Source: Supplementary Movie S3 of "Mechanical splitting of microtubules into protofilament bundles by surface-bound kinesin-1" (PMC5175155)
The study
The authors use a cell-free gliding assay, in which kinesin-1 motors fixed to a casein-coated glass surface move microtubules in the presence of ATP (1 mM). They examine how the microtubules hold up during transport, and vary motor density, the motor's link to the surface and microtubule composition.

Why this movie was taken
It is one of the example fluorescence movies of the basic assay. Microtubules are paclitaxel-stabilised and labelled with TRITC (standard mix 20% labelled tubulin), shown as white on black; the motors are not visible in this channel. The motor is probably the short GFP-kinesin fusion held by anti-GFP antibody, but the caption for this movie does not say so. Single panel, 100x objective. The printed clock runs from 00:00 to 00:40 s over 21 frames, so about 2 s per frame. Scale bar 5 µm. A green arrow drawn in the first frame marks the location of interest.

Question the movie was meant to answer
What happens, if anything, to the microtubule at the arrowed location as the filaments move over the kinesin surface, in shape, integrity and motion?

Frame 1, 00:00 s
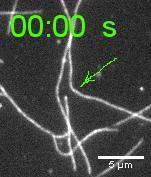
Surface-bound kinesin-1 motors, invisible here, are the engine of this cell-free system. Each hydrolyses ATP to step toward a microtubule's plus end, but because the motors are anchored, the filament should glide with its minus end leading, typically at several hundred nanometres per second in comparable assays at saturating ATP. Paclitaxel stabilises the tubulin lattice against the rapid depolymerisation of dynamic microtubules, and the TRITC signal reports where labelled lattice remains. The experiment asks whether that lattice withstands the forces of its own transport.

At the start, the arrowed microtubule is continuous, with no gap or obvious dimming, but it turns sharply within roughly 1–2 µm. Microtubules have persistence lengths of millimetres in other measurements, so thermal bending alone could not plausibly maintain this curve; attached motors probably hold it in place, storing elastic strain. The bend could have arisen as a searching leading tip was redirected, or by compression behind a stalled segment. Tight curves elsewhere suggest that such bending is not unique, while brighter crossings and overlaps show where filaments might obstruct one another. A single frame cannot reveal gliding direction, polarity or existing submicroscopic lattice damage, so whether this bend travels, relaxes or fails remains open.

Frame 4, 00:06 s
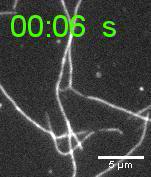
The arrowed microtubule is coming apart lengthwise at its bend while kinesin keeps pulling it. The smooth curve sharpens to a kink by about 2 s. A faint strand then leaves its convex side and reaches the neighbouring microtubule, as the arm beyond the kink dims. The boundary with full brightness moves roughly 2 µm down that arm in 4 s, close to the 0.5 µm/s of nearby free tips, so it behaves as a fixed point on the gliding lattice. Intact lattice therefore probably feeds into the kink from the crossing above and emerges as two thinner protofilament bundles.

The signal supports this: the dim arm carries about 60% and the strand about a third of the intact filament's TRITC brightness, so together they account for most of the lattice. That favours splitting over bleaching or lift-off, although individual protofilaments are unresolved. Curvature strain probably opens weak lateral contacts, and motors may carry the bundles along separate paths; paclitaxel evidently does not prevent this.

At the sharp bend at lower left, by contrast, one end lengthens as the hook's far end withdraws, as expected for a microtubule gliding around its own hook. The short curved piece beyond moves the opposite way, so the gap that opens there is probably two microtubules parting rather than a break.

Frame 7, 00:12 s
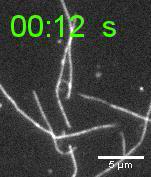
The arrowed microtubule has now gone from splitting to breaking, and kinesin keeps moving both products. Through 10 s the kink stays in place while the thinned stretch beyond it lengthens, its full-brightness boundary advancing about 2.7 µm in 6 s. By 12 s the remaining link has parted: the front section glides off with a dim tail some 3.5 µm long, while the parent pushes a new, fully bright end about 1 µm straight past the old kink. Both ends move at roughly gliding speed, so severing followed by transport fits better than depolymerisation. The thin bundle probably could not bear the load at the kink.

The peeled strand has meanwhile curled back on itself. It ran straight to the neighbour at 4–6 s, but by 8 s a second faint arc lies nearer the crossing above, and by 10–12 s the strand closes into a loop about 1 µm across. That loop needs a little over 3 µm of strand, close to the 3.5 µm of thinned lattice on the other side of the split, and it formed about as fast as lattice was fed through the kink. Bundles split from microtubules glide in circles on kinesin in other work (cited in PMC5522458), so surface motors are probably driving this strand round, helped by the intrinsic curvature of released protofilaments.

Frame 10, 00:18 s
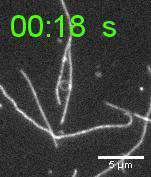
Kinesin now carries the break products apart, and the damage at the original kink has stopped spreading. The severed front section moves about 2.9 µm in 6 s, yet its dim tail stays roughly 3.3 µm long, which argues against both further unzipping and depolymerisation. The parent's new leading end advances at a similar speed, about 0.5 µm/s, meets the neighbour's withdrawing trailing end at 16 s and passes it without visible harm, so contact alone need not cause failure.

The peeled strand remains a faint closed ring about 1 µm across beside the old kink, its near side lying along the parent's track. The parent slides past without dragging it away, so the strand has probably come free of the moving lattice. A closed ring looks the same whether it is parked or circling on its motors, so this interval cannot tell the two apart.

A second microtubule, below, is becoming strained: its dim leading tip swings into a hairpin near the severed tail. Its turn begins before contact, so a thin, curved tip or local pinning is more likely than simple collision. Whether it splits remains open.

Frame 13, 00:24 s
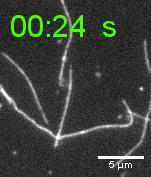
Kinesin keeps transporting the shortened parent as a working microtubule, so severing cost it length but not motility. Its leading end advances about 2.7 µm in 6 s and crosses the lower microtubule by 24 s without bending or splitting, while its trailing end clears the upper crossing. The peeled strand stays behind as the parent slides past, so it is probably detached. Only an arc of its ring is distinct by 24 s, because the neighbour's withdrawing trailing end lies across one side and the parent runs along the other; the ring need not have changed.

The lower microtubule's tip now takes the strain. It curls at 20 s and at 22 s is frayed into several faint strands beside the end of the severed tail. By 24 s a single projection extends across that tail, and a faint speck is left just where the frayed strands lay. The tip probably stayed pinned while motors behind kept pushing, then came free and shed a small piece of its lattice. Other work with kinesin-driven microtubules finds breakage mostly when a tip is pinned and strongly bent (PMC9719553), which fits this sequence, although a particle landing at that spot is not excluded.

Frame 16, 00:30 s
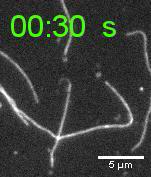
Kinesin now drives another sharp bend without further visible splitting. The lower microtubule's hairpin stays in place while its leading end glides on about 2.8 µm as one evenly bright filament, and a brighter patch of its lattice travels a similar distance toward the bend. The speck left where its tip frayed stays put with steady brightness, as a shed piece would; any loss was confined to the tip. The right-hand microtubule also steers its tip through a near right angle intact. Curvature alone therefore seems insufficient; failure probably also needs a weak lattice or an unfavourable load.

The peeled strand's ring is plain again at 26–28 s, once the neighbour has withdrawn, and then opens. By 30 s its lower outer arc has faded and the rest looks like a hook joined to the parent's end. The parent's trailing end, however, recedes steadily at about 0.9 µm per 2 s, which puts it at a dimmer notch below the hook. The stretch above that notch is therefore probably strand lying along the parent's track, not a tail being pulled out. Whether the two are briefly attached cannot be told.

The parent's front keeps gliding but bends, with a faint side projection; one frame cannot distinguish renewed splitting from a particle.

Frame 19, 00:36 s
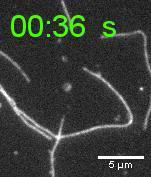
The peeled strand moves round its own ring, so surface kinesin is probably still driving it. At 30 s its free end lies on the outer side of the hook; by 32 s that side is empty and the end has reached the top, and by 34 s the top is empty too. That is roughly 0.6–0.8 µm per 2 s, somewhat slower than the microtubules and in the same sense as the strand first curled. By 34–36 s it is wound into a compact, brighter patch beside the old kink. Bundles split from microtubules circle on kinesin in other work, and single protofilaments glide more slowly than microtubules (PMC5522458). Passive curling, or a shift in focus, is a weaker explanation for such an ordered sequence.

The parent leaves the strand behind without losing visible length: its trailing end recedes about 0.9 µm in each 2 s, with no jump at 32 s. The patch's signal also roughly matches that expected from the peeled strand alone, so no extra parental lattice is needed.

The hairpin continues to transmit intact lattice: its leading end advances about 2.8 µm past a speck already on the surface, which then resembles a side branch. The parent's projection I questioned also stays nearly fixed while the filament glides, favouring a stationary particle over renewed splitting. A second tip advances about 3 µm alongside the lower microtubule without dimming it, consistent with a separate filament.

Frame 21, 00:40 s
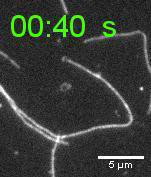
Kinesin keeps the shortened parent microtubule gliding while the curled strand stays behind. The parent's trailing end recedes a little under 2 µm in 4 s and nears the crossing with the lower microtubule without renewed fraying. The strand loosens from a compact patch into an arc at 38 s and an open ring about 1 µm across at 40 s, with its signal nearly unchanged. It is therefore not dissolving, and its material is shifting around the same spot. That fits a flexible protofilament bundle still circling on its motors, going nowhere because its path is so tightly curved; drifting focus could account for part of the change.

The lower microtubule still passes through its stationary hairpin as an evenly bright filament. Its tip advances about 2 µm to a pre-existing speck, so its apparent terminal curl is probably overlap. The speck where its tip frayed remains but fades by 40 s. The second tip crosses the parent and diverges, supporting a separate filament.

At the arrowed site, then, the lattice split and broke, but the main products remained motile and the peeled strand kept rearranging in place. Sharp bending evidently permits failure without guaranteeing it; this movie cannot identify the initiating defect or force.

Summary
Surface-anchored kinesin-1, unseen here, steps along each microtubule using ATP and so propels the filament, whose paclitaxel-stabilised lattice must bear the resulting bending and tension. At 0 s the arrowed microtubule is continuous through a sharp bend. Between 2 and 6 s it kinks and sheds a faint strand on its convex side while the arm beyond dims; the arm keeps about 60% and the strand carries about a third of the intact brightness, which fits lengthwise splitting into two protofilament bundles. By 12 s the remaining link has broken. The front section glides off with a dim tail of about 3.3–3.5 µm, and the parent extends a new leading end straight past the kink. Both move at about 0.5 µm/s, so they remain motile, and the tail's stable length through 18 s argues against depolymerisation. The peeled strand closes into a ring about 1 µm across by 10–12 s and stays at that spot. At 28–34 s, as the parent's trailing end slides past without visible loss, the strand's free end travels round the ring, so it is probably still driven by motors. A lower microtubule's tip frays at 20–22 s and probably leaves a small piece behind; from 24 to 40 s the rest threads through a hairpin intact.

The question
The arrowed microtubule kinks, splits lengthwise and then breaks, while its two main products keep gliding and a thin strand is peeled off its side and winds into a small ring. The movie answers clearly for breakage and continued motion: compare 0 s (continuous), 12 s (two separated ends), and 24–40 s (shortened parent still travelling). It answers well, though indirectly, for splitting. The strand and the dimmed arm appear together at 2–6 s, their brightness adds up to roughly the whole filament, and the ring's contour matches the dim tail's length; individual protofilaments are unresolved. The cause is not answered: motors, forces and prior lattice defects are invisible, and this is a single event without a low-motor or no-ATP comparison.

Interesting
1. *Splitting stopped once the link broke.* The boundary between full and thinned lattice travelled with the gliding filament, so lattice split only as it passed the kink, and the dim tail then held its length. This suggests that unzipping needed diverging pulls at the kink and that a partial lattice can persist in paclitaxel. Moderately sure. Calibrated intensity could estimate protofilament number, electron microscopy could check it, and motor density could be varied.

2. *The peeled strand seems to circle on its motors.* Its free end moves round the ring at about 0.3–0.4 µm/s, in the sense in which it first curled. Circular motion of split bundles, and slower gliding of protofilaments than of microtubules, are reported elsewhere (PMC5522458). Moderately sure from 28–34 s; the earlier closed ring cannot show rotation. Faster imaging with sparse speckle labelling, and a no-ATP wash, would test whether motors or relaxation move it.

3. *Similarly tight bends had different fates.* The lower hairpin passed many micrometres of lattice intact, hinting that local defects or load direction decide failure. In a comparable assay high curvature alone rarely broke microtubules, whereas curvature plus a pinned tip often did (PMC9719553). Tentative here, from few bends. Failure rates could be compared at matched curvature, with and without pinning, in annealed, defect-seeded or GMPCPP-grown microtubules.

